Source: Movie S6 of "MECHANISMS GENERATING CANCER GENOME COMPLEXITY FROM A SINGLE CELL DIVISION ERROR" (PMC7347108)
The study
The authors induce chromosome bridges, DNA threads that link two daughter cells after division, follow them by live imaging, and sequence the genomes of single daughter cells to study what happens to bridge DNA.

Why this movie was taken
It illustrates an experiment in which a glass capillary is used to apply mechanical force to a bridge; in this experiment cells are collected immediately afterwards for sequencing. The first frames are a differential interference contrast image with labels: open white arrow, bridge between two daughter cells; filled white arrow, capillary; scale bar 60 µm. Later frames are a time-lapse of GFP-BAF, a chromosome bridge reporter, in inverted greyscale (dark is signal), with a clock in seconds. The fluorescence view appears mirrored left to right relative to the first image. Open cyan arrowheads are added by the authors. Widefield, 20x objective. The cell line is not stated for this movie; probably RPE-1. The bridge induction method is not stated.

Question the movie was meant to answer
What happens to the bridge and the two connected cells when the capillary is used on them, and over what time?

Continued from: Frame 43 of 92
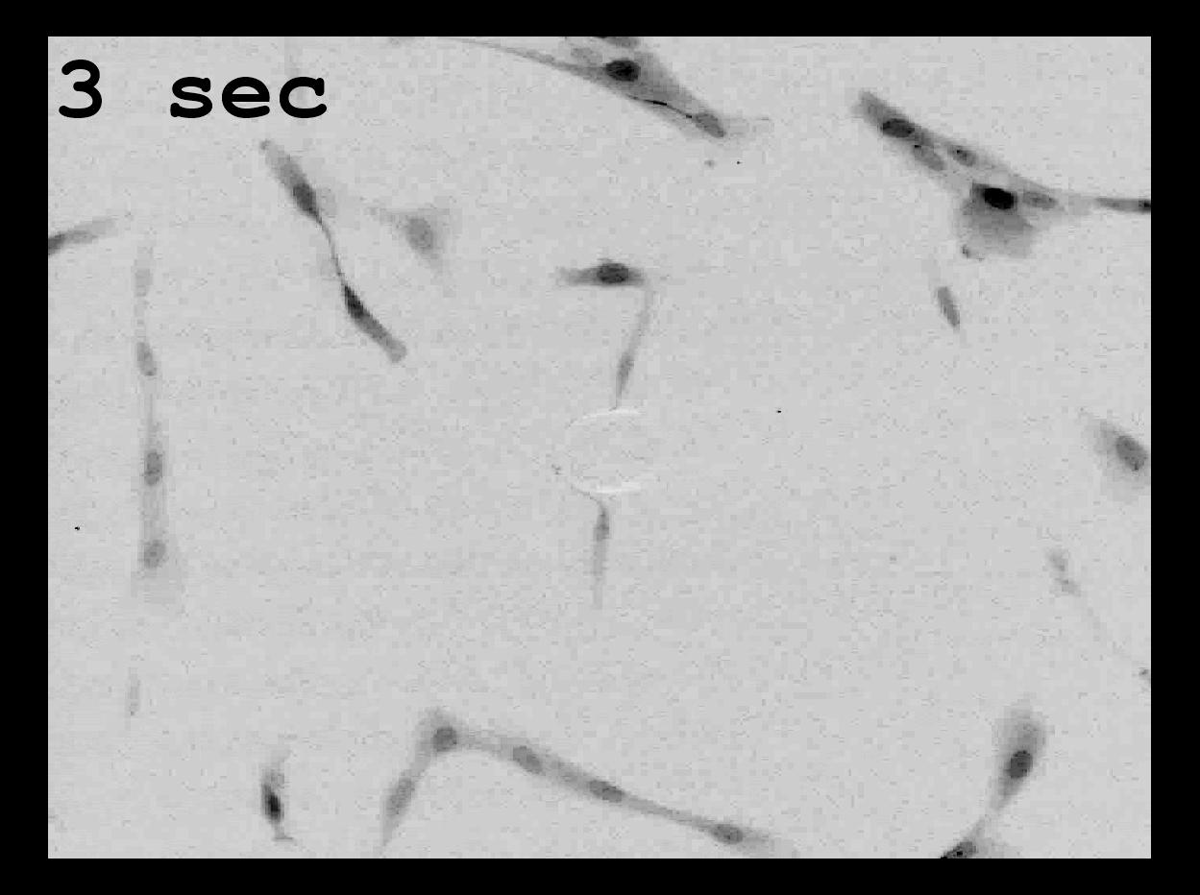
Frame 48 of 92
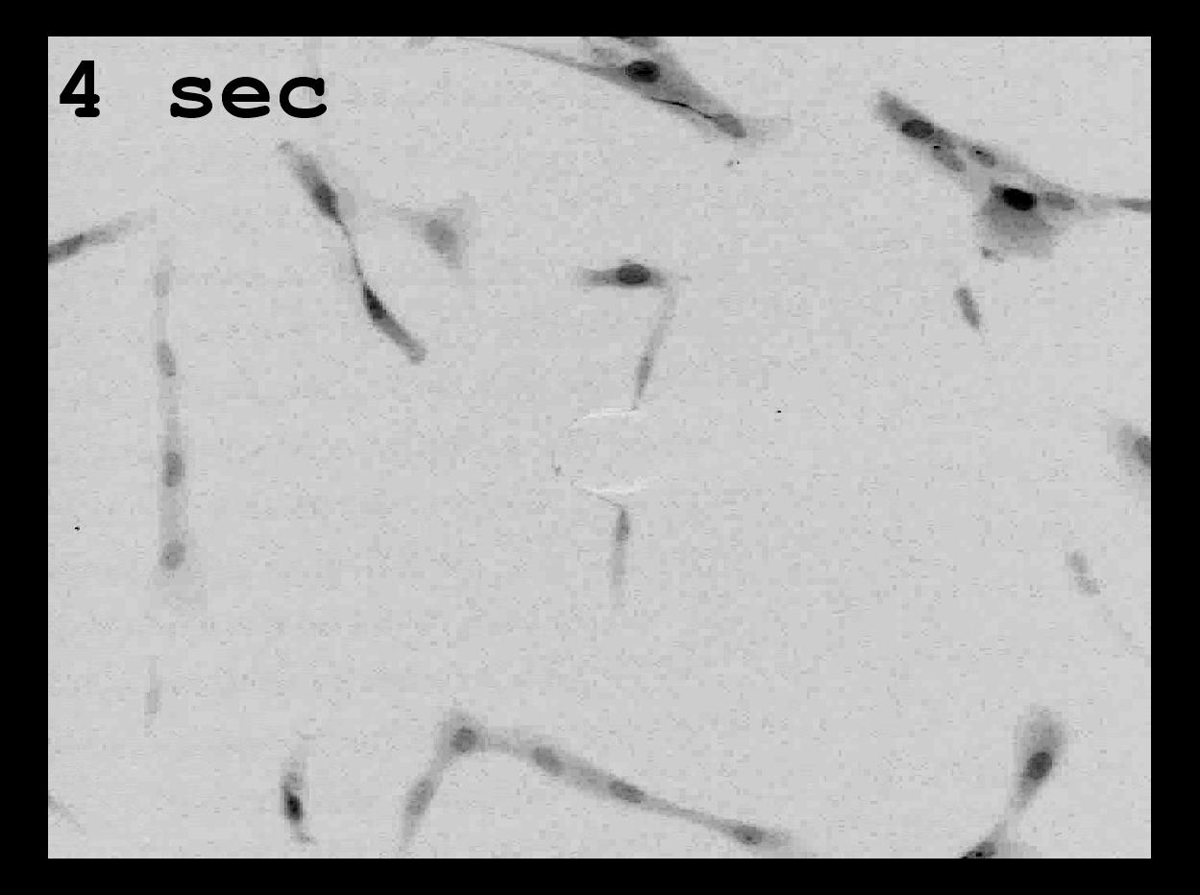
The bridge is still being drawn out around the glass while both sisters hold their ground. The stage carries the cells another 10 µm or so at a steady pace, and both nuclei keep step with their neighbours, still about 83 µm apart. Both sisters remain tethered: the lower trace leaves its tip and runs sharply back toward the outside of the rim, slanting more than before, and the upper trace follows the rim's opposite side. Together they outline almost the whole loop, which supports one unbroken thread whose middle falls further behind.

The loop's path between the nuclei is now roughly 50–65% longer than the straight line. Isolated chromatin fibres and chromosomes can extend several-fold without breaking, so this is tolerable, particularly if DNA pays out from the nuclei. Neither nucleus visibly deforms or slides at this resolution.

The signal at the far side of the loop is faint, so a hidden break there is possible, but no recoil supports one.

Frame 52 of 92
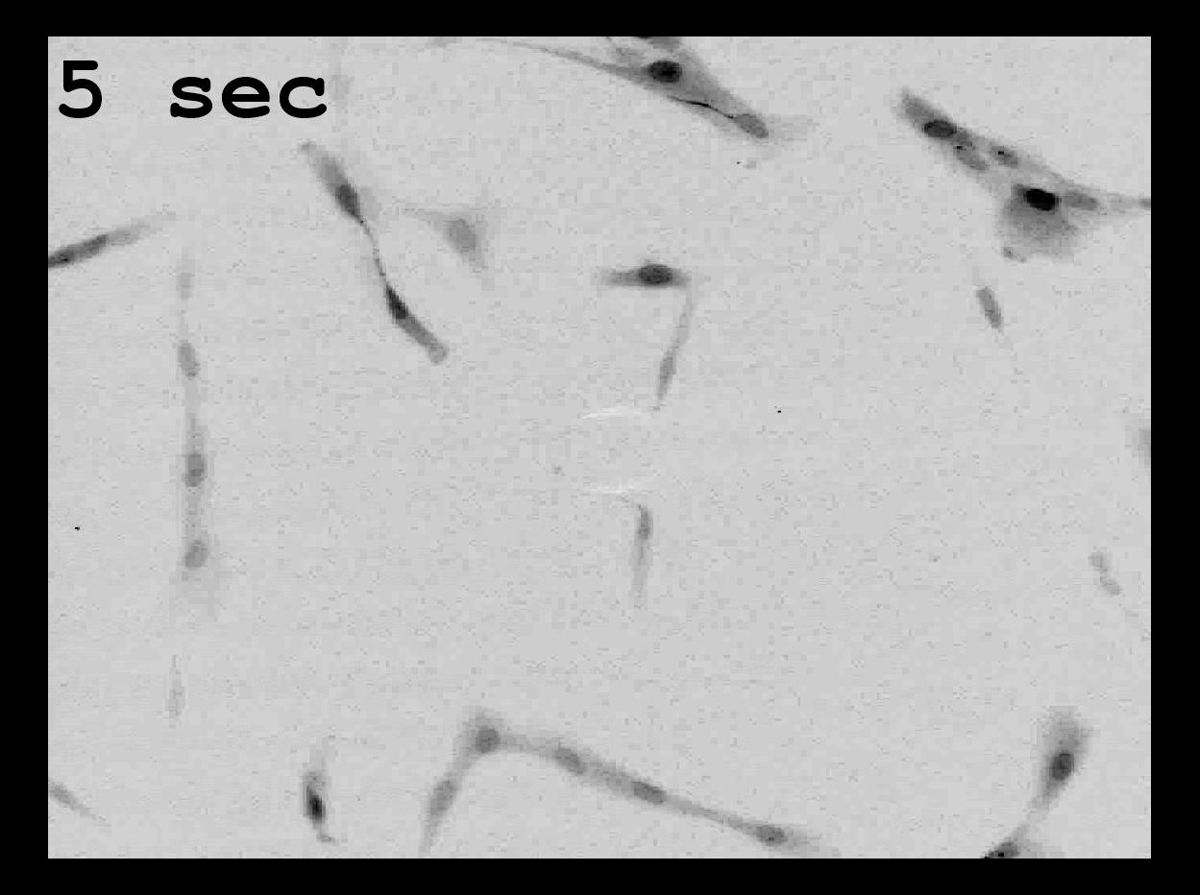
The bridge is probably still under load, and both sisters remain anchored as the stage moves them about another 11 µm past the glass. The nuclei stay within a micrometre or two of their earlier spacing and keep pace with their neighbours. The lower sister's tapered tip still hooks back toward the rim, which fits a tether pulling on its flexible end while adhesions hold the body and nucleus. If the thread were freed near this tip, the hook would probably begin to relax, although it could persist for a short time.

If the bridge still passes round the outer side of the rim, its path is now roughly 75–100% longer than the straight line. DNA unfolding or paying out from the nuclei could supply that length, but neither is directly visible. The lower trace beyond the hook is fainter and shorter, but a weak trace still follows the rim on the upper sister's side. Thinning of the DNA and its BAF as it stretches, or defocus, is therefore likelier than a break, although the far side of the loop can no longer be followed well.

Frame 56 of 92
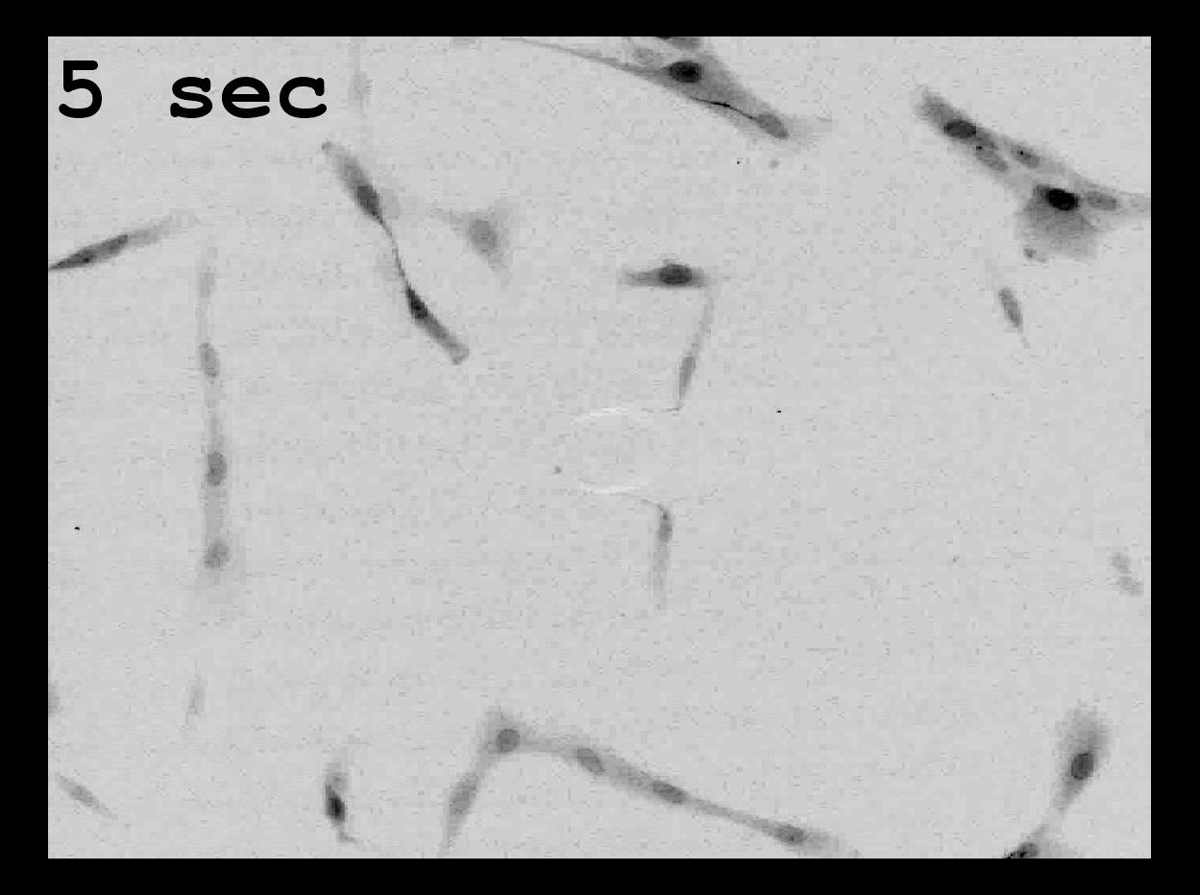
The bridge is probably still intact and being stretched further around the glass, with the pull on both sisters now plain. As the upper sister's tip is carried past the rim, its GFP-BAF tether comes clear of the glass edge and runs back at least 40 µm along the rim, while the lower sister's tip still hooks the same way. Two tethers converging on the capillary are what a single thread looped round it would produce. The far side of the loop has become too faint to follow, probably because the DNA and its BAF are spread thinner, and broken ends stuck to the glass could look similar.

The stage carries the cells another 11 µm or so. Both nuclei stay about 83 µm apart and keep pace with their neighbours, so adhesions are holding while the flexible tips bend. If the loop is complete, its path is now about twice the straight line or slightly more. Unfolding chromatin, or DNA drawn from the nuclei, could supply this, but neither nucleus visibly deforms. Neither tether recoils.

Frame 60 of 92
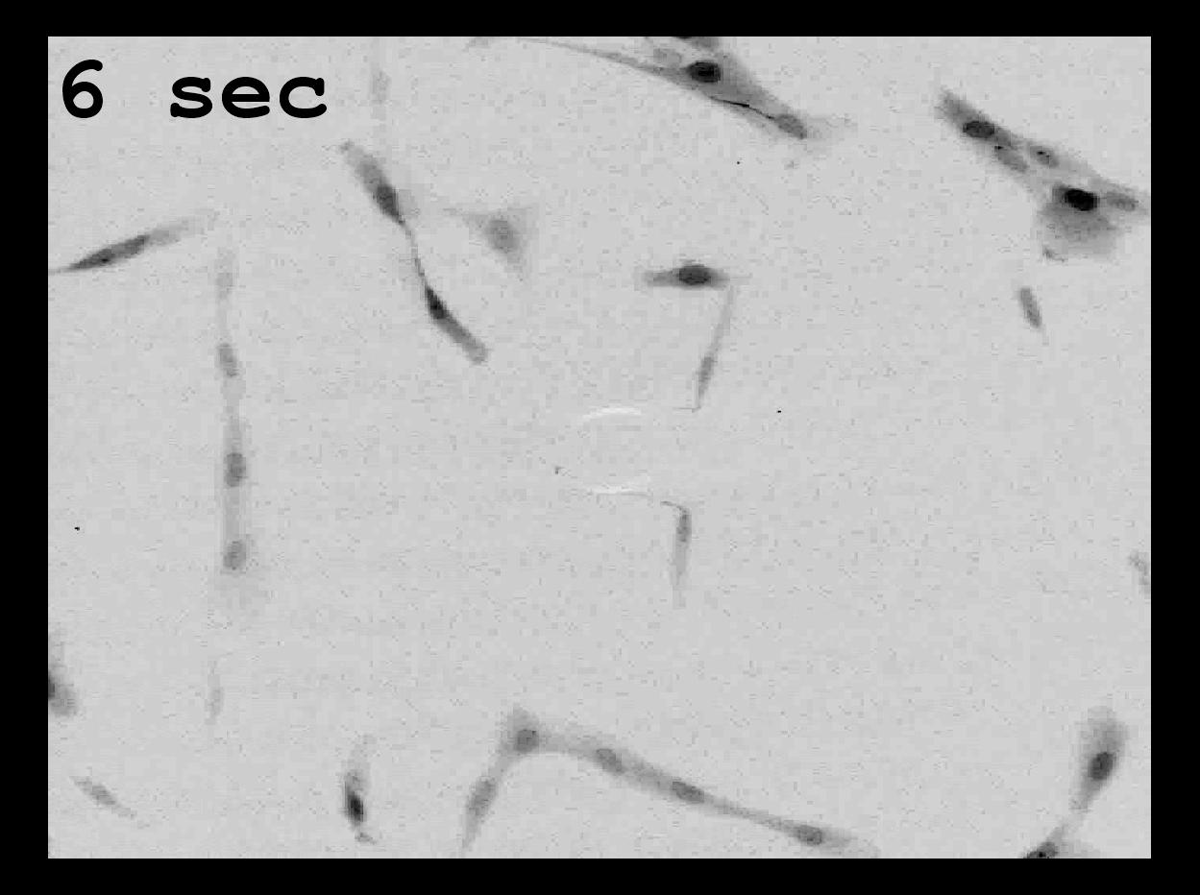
The bridge has probably just broken on the upper sister's side, about 3 s after the glass caught it. At about 5.6 s the upper sister's GFP-BAF arm stops reaching along the rim. Its visible part shortens from more than 40 µm to about 24 µm in roughly a tenth of a second and to about 14 µm by the end of the interval. Its end leaves the glass and a gap opens between them, although the cell is still moving away. A tether still held there should lengthen instead. Fading of the thinnest DNA could contribute, but the end moves with the cell as a freed end would.

The lower sister's arm does not recoil. Its hook persists and a faint line still runs back under the rim, so this side still drags on the glass. One break in the upper arm, leaving most of the loop with the lower sister, would explain both.

As the stage carries the cells another 10 µm, the tips keep close pace with their nuclei, still about 83 µm apart, so the adhesions near them outlasted the bridge. At the break the loop was about twice the straight line. Neither nucleus visibly deforms. The break point itself is not resolved.

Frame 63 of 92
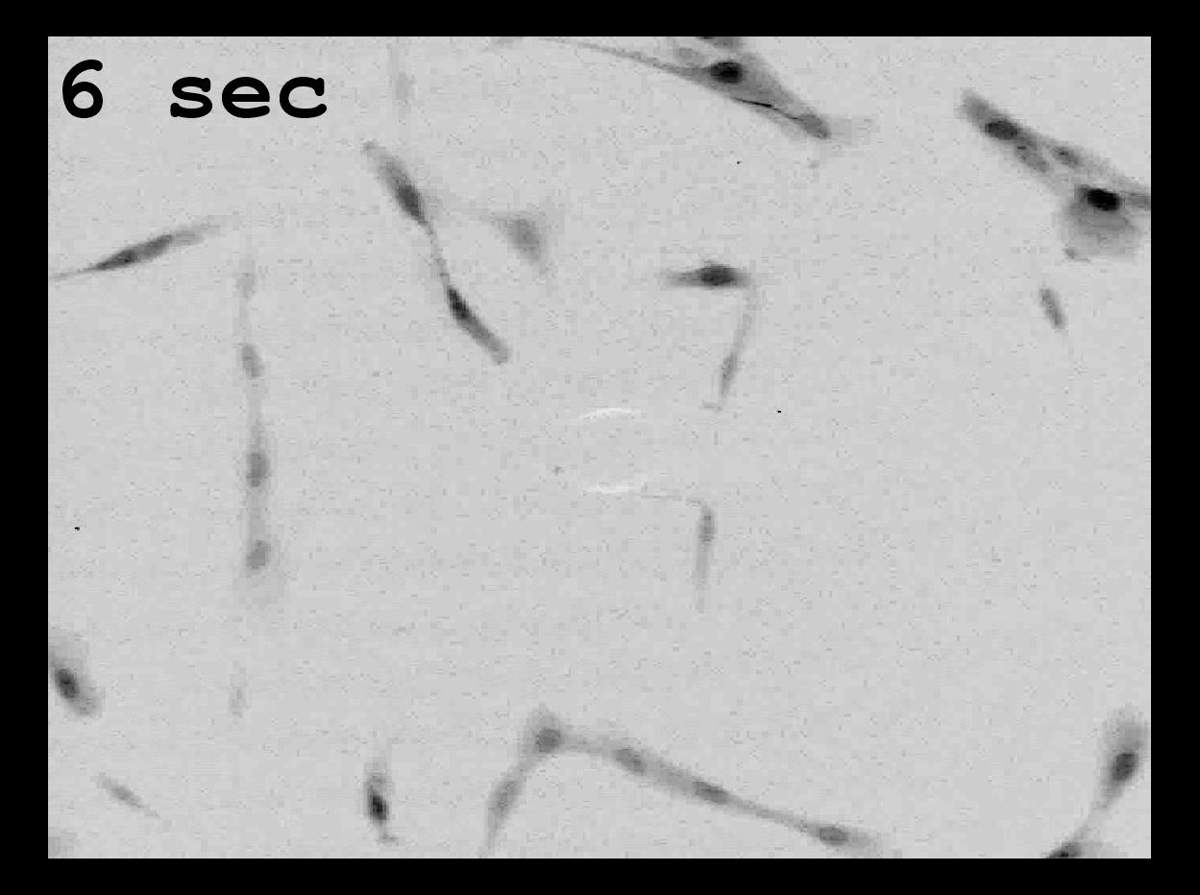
The lower sister's arm is still dragging on the capillary, while the upper arm stays short and free. As the stage carries the cells another 12 µm or so, the lower GFP-BAF trace shows as a thin, nearly straight line of roughly 35–40 µm from the cell tip back under the rim. A straight line is expected of a thread under tension.

The far end of this line is not fixed, however. It advances along the underside of the glass toward the cell, so the arm is probably sliding round the capillary with friction or weak sticking holding it straight. That is what the long piece of a bridge broken on the upper side would do. A thread still anchored on the glass but fading at its far end is less likely, though the trace there is close to the noise.

The upper sister's remnant travels with its cell at about 13 µm, so its gap to the rim widens. Both nuclei keep pace with their neighbours, about 84 µm apart, so adhesions are still holding, and a complete loop is no longer a good description.

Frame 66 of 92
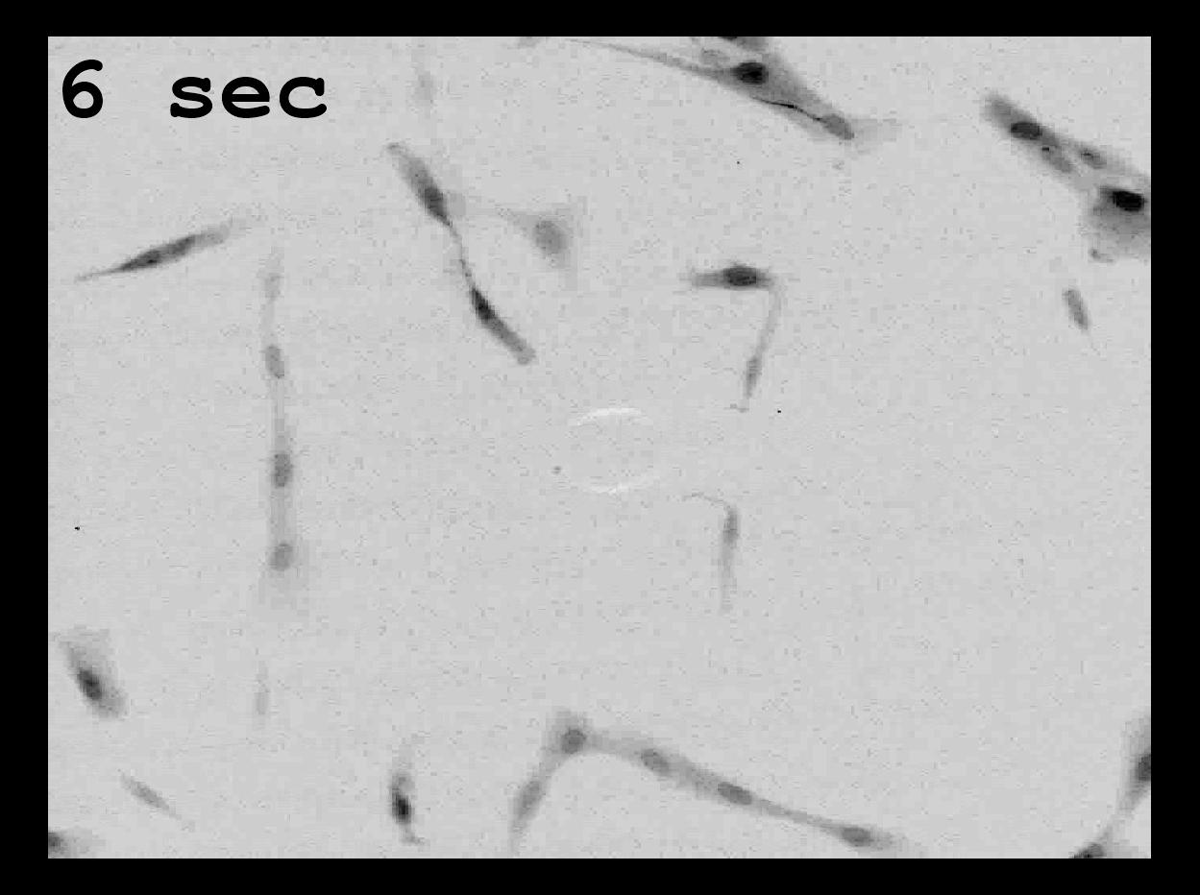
The lower sister's arm has now come off the glass, so the break is complete on both sides. It behaves like a slack, freed end rather than a tether. Its GFP-BAF line, nearly straight and reaching the rim a moment ago, retracts from roughly 35 µm to 25 µm in about 0.4 s and curves. Its far end moves faster than the cell it belongs to, leaving a widening gap to the glass. Thinning of the signal alone could shorten the visible line but would not readily explain the curve, so loss of tension fits better.

The upper sister's short stub just travels with its cell, and no thread crosses between the two tips. An intact loop could not have freed the upper arm first, so the order supports a break on the upper side followed by the lower piece slipping off the capillary.

The recoil is only partial, perhaps because overstretched chromatin and its cytoplasmic sleeve shorten slowly against fluid drag. Both sisters stay attached, their nuclei still about 84 µm apart, so the bridge probably failed before their adhesions.

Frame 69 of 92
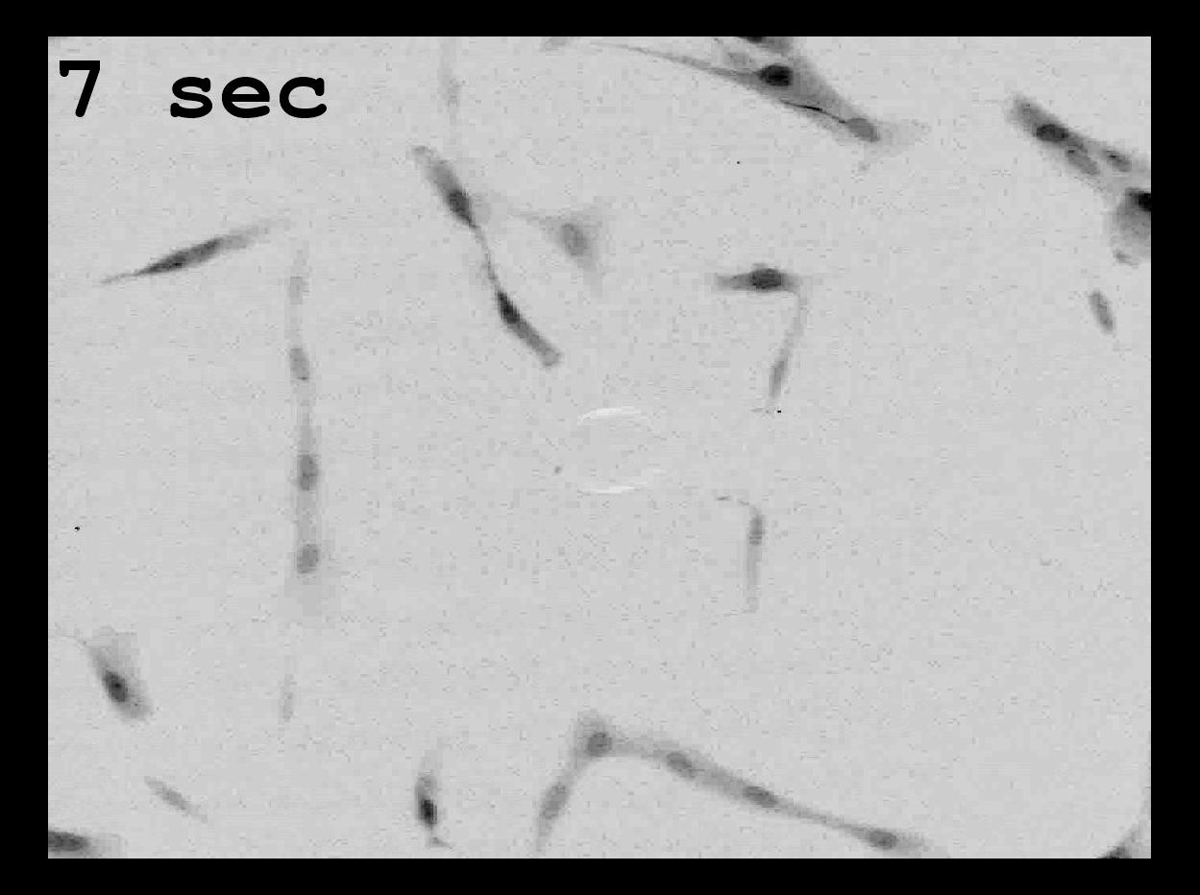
The break now looks more secure: neither sister shows a working tether to the capillary. The stage moves all the cells about another 14 µm, and the lower sister's GFP-BAF remnant travels with its cell, so the gap from its visible end to the rim roughly doubles to about 30 µm. The upper sister's short stub likewise keeps pace with its cell, and still no thread joins the two tips.

The lower remnant goes on recoiling, but more slowly, from about 25 to 22 µm, and its free end becomes denser in GFP-BAF, as expected if stretched DNA is gathering back. Its persistent sideways bend shows that recovery is far from complete over this fraction of a second, perhaps because the chromatin and its sleeve were permanently deformed or are held back by drag. A strand too thin to detect could still reach the glass, but it would pull the visible part longer, not let it shorten.

Both sisters remain attached, with their nuclei about 83 µm apart and no visible rounding.

